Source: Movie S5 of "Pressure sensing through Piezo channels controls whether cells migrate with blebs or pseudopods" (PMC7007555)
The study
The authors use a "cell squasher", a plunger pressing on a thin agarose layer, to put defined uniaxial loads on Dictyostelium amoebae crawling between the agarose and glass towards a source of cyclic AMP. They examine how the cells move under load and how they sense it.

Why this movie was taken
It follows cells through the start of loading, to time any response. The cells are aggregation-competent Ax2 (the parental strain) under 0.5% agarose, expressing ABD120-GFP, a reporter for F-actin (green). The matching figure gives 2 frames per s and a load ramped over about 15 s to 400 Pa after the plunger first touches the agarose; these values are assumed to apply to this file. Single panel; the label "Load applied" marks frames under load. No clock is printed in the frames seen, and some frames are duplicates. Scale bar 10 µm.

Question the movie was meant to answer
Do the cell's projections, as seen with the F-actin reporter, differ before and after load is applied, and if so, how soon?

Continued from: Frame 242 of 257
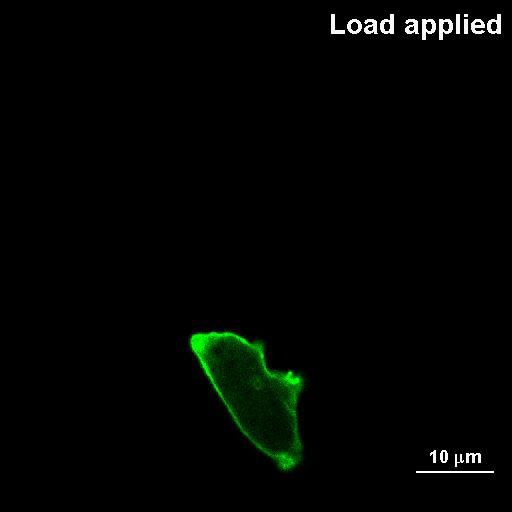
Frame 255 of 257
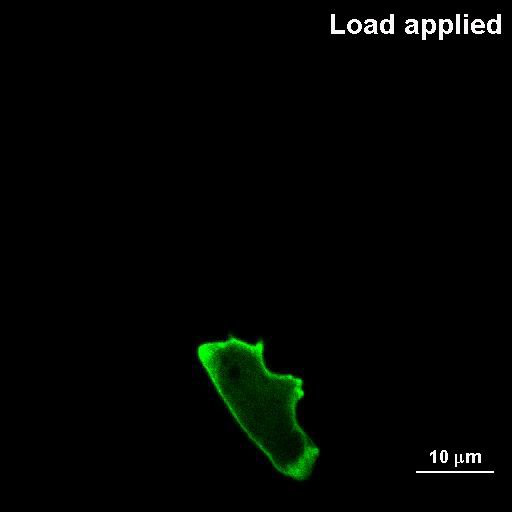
The amoeba, about 59 s into load at the assumed rate, now advances with a bleb and an actin-filled tip side by side. A dim lobe opens on the flank just behind the tip within about 1 s, beyond a persisting F-actin line, and an asterisk appears beside it. The lobe enlarges over the next 1 s, then F-actin fills its outer corner while the old cortex lingers as a scar. The tip's small knob also broadens into a grainy cap that merges with this corner, as expected of a pseudopod, so polymerisation probably builds on ground the bleb gained.

The side projection gains about another 0.5 µm, stops, and then draws back about 0.8 µm sideways. It hardly moves along the direction of travel while the cell slides past, as does the older wedge's point. This weakens my suggestion that polymerisation was taking over there and favours corners held by gel or glass and slowly pulled in.

The actin-dense rear advances about 1.6 µm and the front about 1.9 µm in roughly 4 s. Blebs thus recur late under load, but this cell's baseline blebs and persistent pseudopods support a shift in balance rather than a complete switch.

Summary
This amoeba crawls by combining two front-extending machines: Arp2/3-type pseudopods, filled with F-actin as they grow, and blebs, in which fluid pressure, probably from myosin-II contraction, lifts membrane off the cortex. Times take 0.5 s per distinct image; two frames in five are repeats, so each file frame is about 0.3 s. Before load (0–17 s), the polarised cell advanced with a grainy, F-actin-rich tip and small shoulder blebs. Within about 1 s of the load label it was carried sideways passively, shortened from about 25 to 21 µm, and raised a dim lobe about 2 µm deep over a persisting cortex. It was then partly out of view or blurred, with only a doubtful corner bleb at about 8–11 s of load. From about 12 s of load, blebs recurred along the front and one flank until the end (about 59 s of load). Typically they appeared within 0.5–1 s, gained an actin rim over the next 0.5–2 s, and lost their scar in about 2.5–8 s. F-actin-filled tips persisted intermittently, and the actin-dense rear kept pace, so contraction probably helped sustain pressure.

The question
Partly. Projections do differ: unloaded, the cell used an F-actin-filled pseudopod with shoulder blebs under 1 µm deep (frames 26 and 44) and one larger, ambiguous front lobe (frame 22). Under load, many blebs were larger, up to about 2 µm deep (frames 61, 121), and more frequent, while actin-filled tips continued (frames 140–157, 226–255). The printed asterisks, which appear to flag blebs, mark two sites in about 17 s before load and about 19 in 60 s after it, roughly 7 against 19 per minute. With so few baseline events this rise alone could be chance (p about 0.1). The first bleb is faint in the first image after the label and clear in the second, so it came within about 1 s (frames 60–61). Sustained blebbing is clear from about 12 s (frame 98), late in the assumed 15 s ramp, so it began before or near full load. It could have started earlier, because the cell was mostly out of view for about 3 s and then blurred, and a focus change and an abrupt jump precede frame 98. A fast first event and a later rise are shown; a firm latency, and proof in this one cell that load caused the rise, are not.

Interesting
First, new blebs often start in hollows or beside earlier blebs, both forward and rearward (frames 117–157, 186, 228). Other work finds Dictyostelium blebs preferentially from concave regions, where membrane tension helps detachment (PMC5532237). Fairly sure of the pattern, less of the cause here; map bleb sites against prior curvature and alter membrane tension or membrane–cortex linkers such as talin.

Second, the cell's axis turned by about 50° between load onset and about 30 s later, towards the flank that blebbed at onset (frames 61–157). Yet the later side blebs arose almost all on the opposite flank, and the axis then held steady while they continued. The onset bleb may have seeded the turn, but blebs do not simply steer the cell towards their own side; they may form where turning leaves the flank hollow, or a cAMP gradient may set the heading. Low confidence; load cells with known gradient directions, or with uniform cAMP, and compare bleb and turning angles.

Third, side projections with F-actin puncta stopped growing and stayed almost fixed along the direction of travel, drawing in only sideways by about 1–2 µm, while the cell slid past (frames 197–231, 245–255). These could be gel or glass contacts that help the cell resist slipping. Moderate confidence in the stalling, low in the function; track beads in the gel, image contacts by TIRF with an adhesion marker such as paxillin, and test adhesion mutants.

